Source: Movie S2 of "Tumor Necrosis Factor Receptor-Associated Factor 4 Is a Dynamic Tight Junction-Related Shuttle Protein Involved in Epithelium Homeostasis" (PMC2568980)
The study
The authors ask where the adaptor protein TRAF4 sits in cultured epithelial cells and human breast tissue, how this relates to cell-cell junctions, and whether it affects growth-related signalling. In living cells they use fluorescence recovery after photobleaching (FRAP): fluorescence in a chosen area is destroyed with a laser and the area is then followed.

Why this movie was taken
It is part of the FRAP experiments. Living MDCK cells (canine kidney epithelium) were transfected with TRAF4 fused to the yellow fluorescent protein EYFP, left 72 h to polarize and imaged at 37°C on a confocal microscope. Two expressing cells are shown in a single view: the lower one is bleached along its tight junctions with an argon laser, the upper one is not bleached. The only signal is EYFP-TRAF4, apparently shown in a dark-red-to-yellow intensity scale (colour code not stated). One image every 3.3 s, for about 150 s. No clock or scale bar is printed.

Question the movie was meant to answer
After the bleach, what happens to EYFP-TRAF4 fluorescence over time in the bleached area and in the cytoplasm, in the bleached and unbleached cells?

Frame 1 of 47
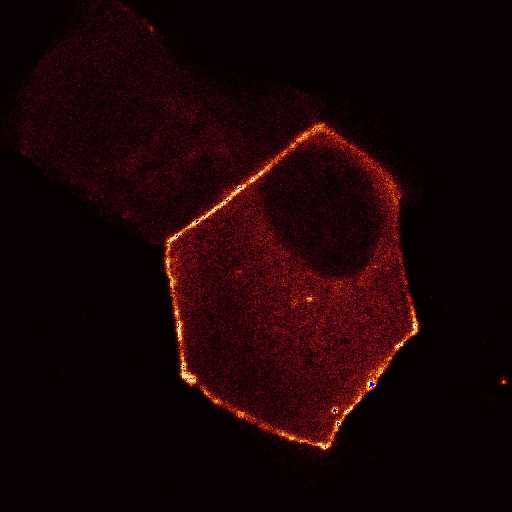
MDCK cells form a polarized sheet, sealed near the apex by a belt of tight junctions where transmembrane proteins are anchored to cytoplasmic scaffolds and actin. TRAF4 is an adaptor with no membrane-spanning segment, so its junctional pool must be held there by protein partners or membrane lipids; in mammary cells its TRAF domain binds phosphoinositides, and this is needed for recruitment to tight junctions (PMC3848981). The bleach will test whether those molecules are fixed in place or trade with a cytoplasmic reserve. If they trade, bleached junctions should regain fluorescence while the cytoplasm of the same cell dims, and the unbleached cell serves as a control for fading from imaging.

The lower cell still appears to be in its pre-bleach state: EYFP-TRAF4 lines nearly its whole polygonal border, unevenly, with a substantial diffuse pool and a few puncta in the cytoplasm. The border beside the large oval that largely excludes the protein, most likely the nucleus, is weaker and more diffuse than the rest. The upper cell expresses much less, and its signal is mainly diffuse, with little enrichment at its free-looking edges. The bright border between the two is therefore probably supplied mostly by the lower cell, though the two membranes cannot be resolved. The dark surroundings are probably non-expressing neighbours. Some junctional pixels look saturated, so the brightest starting levels may be underestimated.

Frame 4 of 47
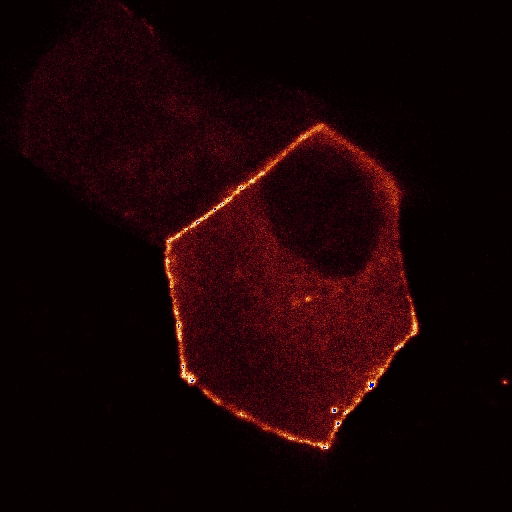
The distribution of EYFP-TRAF4 is at steady state: over about 10 s the lower cell keeps the same bright junctional belt, diffuse cytoplasmic pool and weakly labelled nucleus, and the upper cell stays dim and diffuse. The bleach has not yet happened. Brighter spots along the junction, at some corners and on the side facing away from the upper cell, hold their positions, as do the central puncta, so these local accumulations last at least this long. The small changes in which pixels saturate are no larger than frame-to-frame noise.

A steady pattern does not mean that the molecules are fixed, because binding and release in balance would look the same; only the bleach can separate the two. Neither cell fades obviously over these scans, so imaging alone probably costs little fluorescence, at least over this short baseline.

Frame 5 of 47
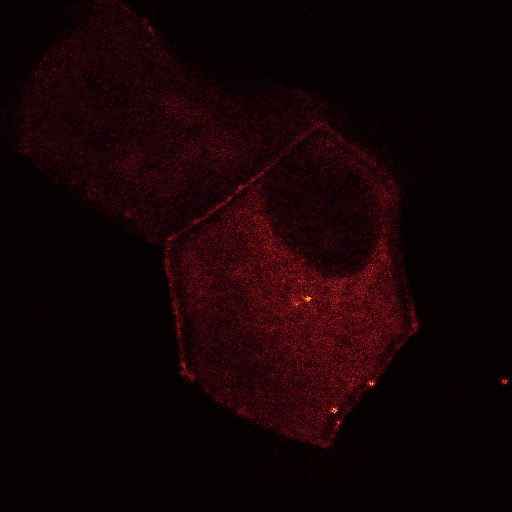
The laser has now bleached the lower cell's junctional EYFP-TRAF4: the bright belt has collapsed around the whole border within one interval. This loss is fluorophore destruction, not TRAF4 leaving the junction; the dark molecules presumably still occupy their binding sites. Most of the interior cytoplasm stays fluorescent, leaving a reserve that could replace them. A dim cytoplasmic rim just inside parts of the border, and the dimmed strip beside the nucleus, suggest that the bleach also caught nearby soluble protein, not yet fully remixed.

A thin labelled line survives at several junctions, including ones without a visibly expressing neighbour, so the upper cell cannot be its only source; incomplete bleaching or very early exchange could explain it. The central puncta persist, as do a few spots near the far border, though these are weaker. The upper cell's cytoplasm shows no clear loss, so it remains a usable control. The shared border's dimming cannot reveal which cell supplied it, because the laser would hit both membranes.

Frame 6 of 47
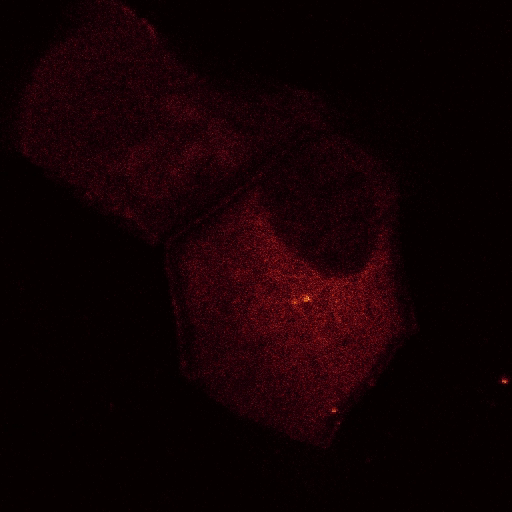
The laser has apparently hit the border again, so this frame, not the last, is closer to the true post-bleach starting point. The thin line of EYFP-TRAF4 that had survived is now nearly gone around the lower cell, and darker bands flank several junctions. Release of bound protein would not be expected to darken the adjoining cytoplasm, so renewed bleaching is the better explanation. This corrects the previous note: the bleach was still incomplete then, and the surviving line was probably mostly unbleached junctional protein rather than early exchange.

Soluble TRAF4 has not yet evened out, since the lower cell's cytoplasm remains brightest centrally and below the nucleus and fades toward the bleached edges. That inner pool can still supply fluorescent replacements. The central puncta persist, but one spot near the far border has nearly vanished and another has dimmed, as expected if the laser reached them. The dark band also enters the upper cell beside the shared border, so that strip is not a clean control, although the rest of the cell is little changed. No junctional recovery is visible yet.

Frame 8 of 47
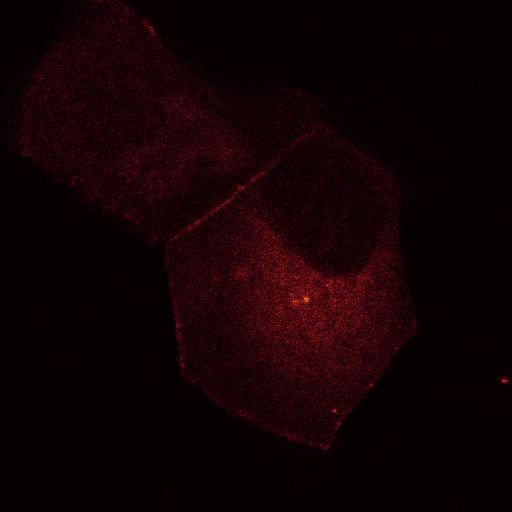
EYFP-TRAF4 is beginning to return to the bleached junctions, so at least part of the junctional pool is exchangeable. The border first darkened further, so the starting point I placed at the previous frame came one interval later. Then, within about 3.3 s, a thin fluorescent line reappeared, clearest at the shared border and fainter along much of the rest of the lower cell's edge. Such a narrow line suggests fluorescent molecules binding at vacated junctional sites, since diffusion alone would refill the edge without concentrating protein there. A slight focus change could contribute. This speed also makes early exchange plausible again for the line seen after the first bleach.

The lower cell's cytoplasm dims, especially peripherally, while the dark bands beside the junctions fade. Bleached and fluorescent soluble molecules are probably mixing, with continued bleaching perhaps adding to the loss, so the dimming cannot all be credited to junctional uptake. The upper cell dims only slightly. Recovery at borders without visibly expressing neighbours points to the lower cell's own reserve; at the shared border, either cell could contribute.

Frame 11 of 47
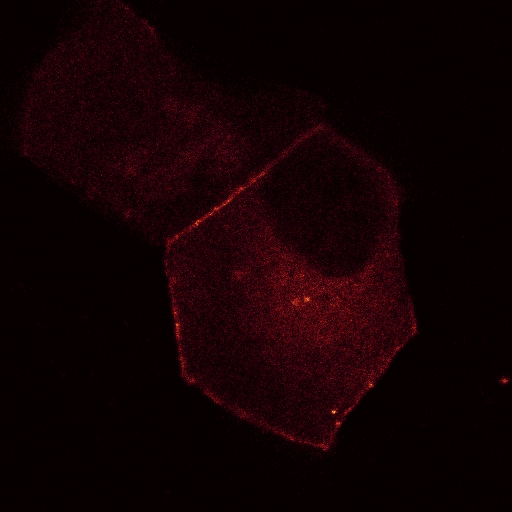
EYFP-TRAF4 keeps accumulating at the lower cell's junctions, so exchange continues within seconds of bleaching. Over about 10 s the line brightens steadily along most of the border, reaching roughly half of the gain from its lowest point that full recovery to the later level would need if the slowing already visible continues, which makes the focus change I considered earlier a less likely cause. The shared border and parts of other edges now stand out from the adjoining cytoplasm, strengthening the case for binding rather than simple diffusive refilling. Spots near the far border brighten where spots had dimmed, suggesting that local binding sites outlast the molecules occupying them.

The cytoplasm's central excess shrinks while the periphery stays dimmer, consistent with fluorescent TRAF4 spreading outward and partly being captured at the junction. Part of this gradient was there before the bleach, so it probably also reflects a thicker central cytoplasm. The brighter central punctum has dimmed too, although the laser did not target it; it may be exchanging TRAF4 with the diluted soluble pool. Edges around the nucleus look weak, but they began weak, and they have regained nearly the same share of their starting signal as the others. The upper cell changes little, so general imaging fade cannot readily explain the lower cell's central loss.

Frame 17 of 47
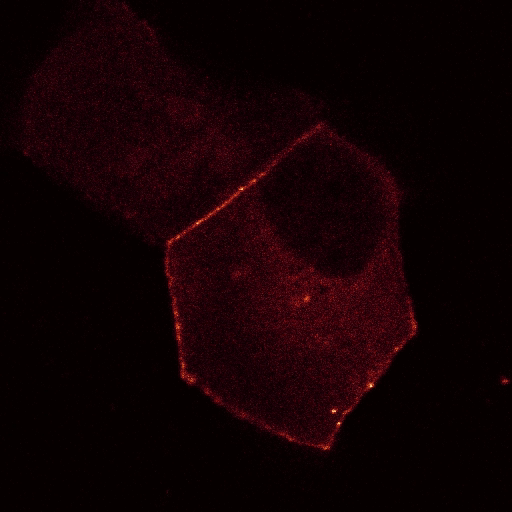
EYFP-TRAF4 continues to move from the cytoplasm to the junctions of the lower cell, now more gradually than in the first seconds after the bleach. Over about 20 s the border gains signal, notably at the shared edge, along the adjoining side and at several corners, while the interior dims and its central excess flattens. These opposite trends fit soluble TRAF4 remixing with bleached molecules while some is captured at the junction. Because the cytoplasm near the junctions no longer brightens much while the line does, binding and release, rather than delivery alone, may increasingly set the pace.

The junction remains well below its starting level, but this does not yet indicate an immobile fraction: bleaching also destroyed part of the fluorescent supply. Of the edges beside the nucleus, one has regained about the same share of its starting signal as the rest of the border; only the diffuse edge nearest the shared border is behind, and the thin cytoplasm beside it is poorly refilled as well. The upper cell dims slightly, so modest imaging fade, or some supply to the shared border, may contribute. The central puncta persist in place, with no clear release into the cytoplasm.

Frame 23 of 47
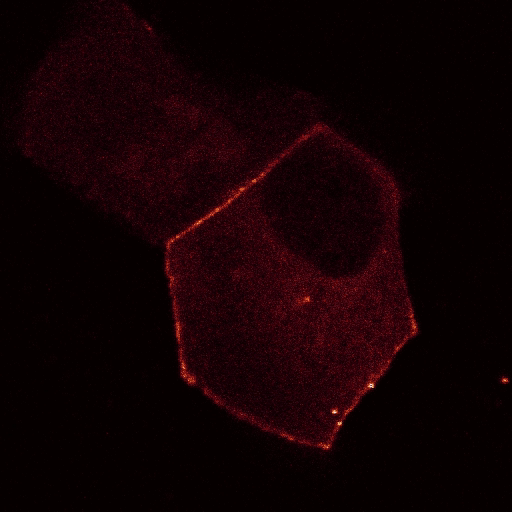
EYFP-TRAF4 exchange in the lower cell is settling toward a new balance. Over about 20 s the junctional line gains only about a tenth, spread over all the edges including those beside the nucleus, while the cytoplasm keeps dimming and its central excess flattens further. Because the junctions hold or gain signal as their supply weakens, the protein is still being retained there rather than simply following the cytoplasmic level. The slowing probably reflects both the refilling of exchangeable sites and a more dilute fluorescent pool, so it does not by itself reveal an immobile fraction.

The compact spots on the far border brighten most clearly, while the one just inside it gains about as much as the line. They probably mark dense clusters of binding sites still exchanging bleached for fluorescent TRAF4. A particle outside the cell brightens over the same interval, so a small focus shift may exaggerate the gain. The central puncta stay in place. The upper cell fades at most slightly, so imaging loss probably explains only part of the lower cell's cytoplasmic decline. Edges beside the nucleus remain the dimmest, as they were before the bleach.

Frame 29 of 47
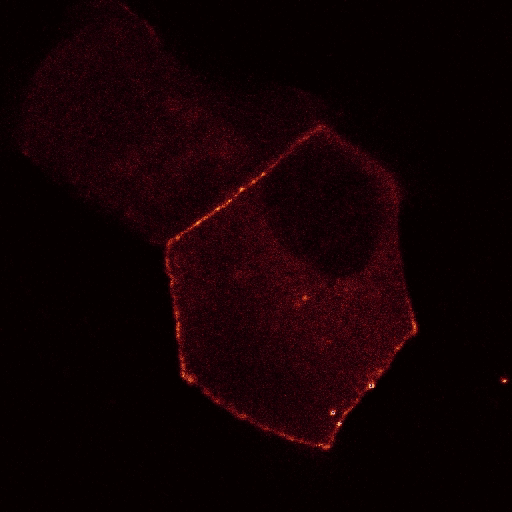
EYFP-TRAF4 in the lower cell is approaching a new balance, but its junctions have not quite finished refilling: over about 20 s the line still gains around 5% along nearly every edge, somewhat more on the side facing away from the upper cell, while the cytoplasm dims only slightly. Such slow gain against a nearly steady supply probably means that fluorescent molecules now bind and leave at almost equal rates, rather than that exchange has stopped.

The compact spots at and just inside the far border gain no more than the line does, although their centres now reach saturation in some scans. Their time course therefore gives no sign that TRAF4 exchanges more slowly in these clusters than along the rest of the junction, though saturation limits the comparison. The central puncta stay near their original place. The edges beside the nucleus are still dim but keep pace with the rest in proportion to where they started. The upper cell's cytoplasm changes little, so imaging fade remains modest.

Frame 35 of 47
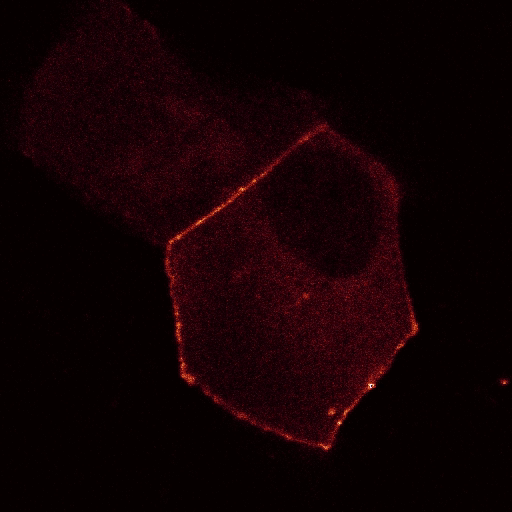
EYFP-TRAF4 now looks close to steady state in the lower cell: over about 20 s the junctional line gains only 2 to 3% overall, keeps its continuity, and the cytoplasm changes little beyond noise. Since the line regained signal earlier, this plateau most likely reflects continuing binding and release in balance, though a plateau alone cannot show ongoing turnover. The line's level below its pre-bleach brightness still does not establish an immobile fraction, because the cell's total fluorescent supply was reduced: the cytoplasm beside the junctions is also down to about half of its starting signal on the display scale.

The compact spot just inside the far border looks broader and loses its saturated centre, but its total light is unchanged, so it has probably moved slightly out of the optical section rather than lost TRAF4. Its neighbours on the border hold their signal. The central puncta look fainter, without clear dispersal. The upper cell changes little. Edges beside the nucleus remain the dimmest, in keeping with their weak start.

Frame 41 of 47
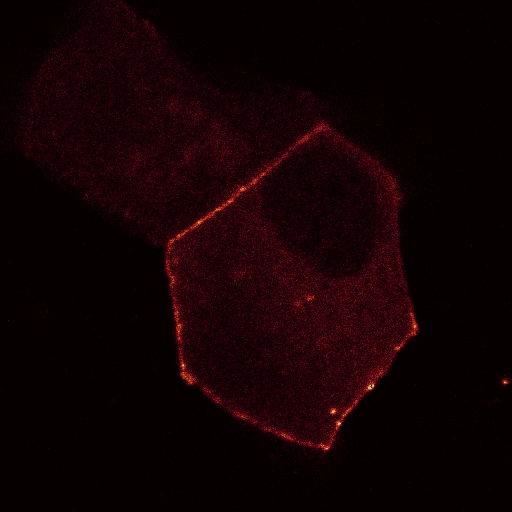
EYFP-TRAF4 stays near steady state in the lower cell. Over about 20 s the junctional line keeps its level along every edge, the shared border included, and the cytoplasm drifts down only marginally. The upper cell may fade slightly too, so imaging loss could explain this small cytoplasmic decline. The line remains clearly above the adjoining cytoplasm, as expected if binding and release are balanced, and the edges beside the nucleus hold their lower level like the rest.

The puncta flicker more than the junction. The central pair becomes distinct again after one member had nearly faded, and the cluster just inside the far border looks compact once more, with its total light still unchanged. Because these structures reappear near the same places, small vertical movements through the optical section are more likely than disassembly. Beneath this flicker, however, the brighter central punctum stands out much less from the cytoplasm than it did before the bleach, which could reflect exchange with the diluted soluble pool, imaging fade or focus.

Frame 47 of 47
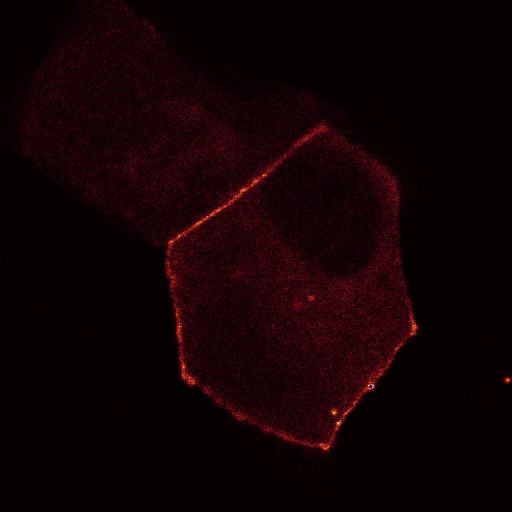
EYFP-TRAF4 stays in balance in the lower cell over this last 20 s or so: the junctional line holds along the border, and the cytoplasm changes no more than the flicker between scans. One member of the central pair of puncta fades again while its partner persists, and the brightest border spot still saturates in some scans, so neither gives a clear measure of exchange.

Across the movie, a substantial part of the junctional TRAF4 has proved mobile. The line began to return within one interval, reached half of its final gain about 13 s after its lowest point, and levelled off by about 70 s, while the lower cell's cytoplasm lost about half its signal and the upper cell's only about 15%. This fits a soluble pool trading with junctional binding sites, though remixing with bleached protein also contributed to the cytoplasmic loss. The line ends at about 40 to 50% of its starting signal, but the cytoplasm beside it ends only slightly higher, so most of the junction's enrichment over its supply is restored. The edges beside the nucleus share in this and show no separate, slower pool. A stably bound fraction remains possible, but saturation and the uncalibrated intensity scale prevent measuring it here.

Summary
MDCK cells seal their sheet with tight junctions. TRAF4 has no membrane-spanning segment, so proteins or lipids must hold it there; in mammary cells phosphoinositide binding is needed (PMC3848981). Before the bleach (0–10 s), the lower cell keeps a steady EYFP-TRAF4 belt along its border and a diffuse cytoplasmic pool. Bleaching from about 13 s nearly erases the belt's fluorescence by 20 s and also darkens the adjoining cytoplasm. From about 23 s a thin line returns; it reaches half of its final gain about 13 s after its lowest point, slows after about 53 s, gains little beyond about 90 s, and stays dimmer than at the start until the end (about 152 s). Meanwhile, the lower cell's cytoplasm loses about half its signal. This fits fluorescent TRAF4 diffusing outward, mixing with bleached molecules and replacing some at junctional sites. The plateau probably reflects binding and release in balance. Edges beside the nucleus stay dim because they began dim; relative to the cytoplasm beside them they recover as well as the rest.

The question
After the bleach, the lower cell's junctions regain fluorescence within seconds, then plateau at about 40–50% of their starting signal on the display scale, while the adjoining cytoplasm ends at about 40–55%. The junction's enrichment over its supply is therefore mostly restored, so the low plateau is largely a lack of fluorescent protein. The upper cell's cytoplasm dims by only about 15%, so general imaging fade explains little of the lower cell's loss. Frame 1 shows the starting state, frame 7 the lowest point, frames 8–17 most of the recovery, and frames 29–47 the plateau. The movie clearly answers the direction of change and shows that much of the junctional pool exchanges. It only partly answers how much moves from cytoplasm to junction: the bleach hit cytoplasm and a strip of the upper cell, some pixels saturate, and the colour scale is uncalibrated, so these percentages are rough.

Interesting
First, bright spots at the far border lose signal and return in the same places, on about the same schedule as the line, suggesting lasting clusters of ordinary binding sites. I am moderately sure for the border spots; the spot just inside was never fully bleached and varies with focus. The brighter central punctum, not targeted by the laser, also loses contrast early after the bleach, as if it too exchanged TRAF4, though fade or focus could contribute. Bleaching single spots in z-stacks, with ZO-1 labelled, would test this.

Second, the dim upper cell shows little junctional enrichment on its other borders, whereas the lower cell lines borders with apparently non-expressing neighbours. Recruitment might depend on expression level or polarization, or the upper cell's junctions may lie out of plane. Confidence is low, with one cell each; z-stacks across many expression levels, and endogenous TRAF4 staining, would help.

Third, the shared border looks brightest after recovery, but it was also brightest before, and it regains no larger share than the far border, which has no visibly expressing neighbour. The upper cell's supply is therefore not needed to explain it, though a small contribution is possible; expressing differently coloured TRAF4 in neighbouring cells and bleaching one colour would tell.

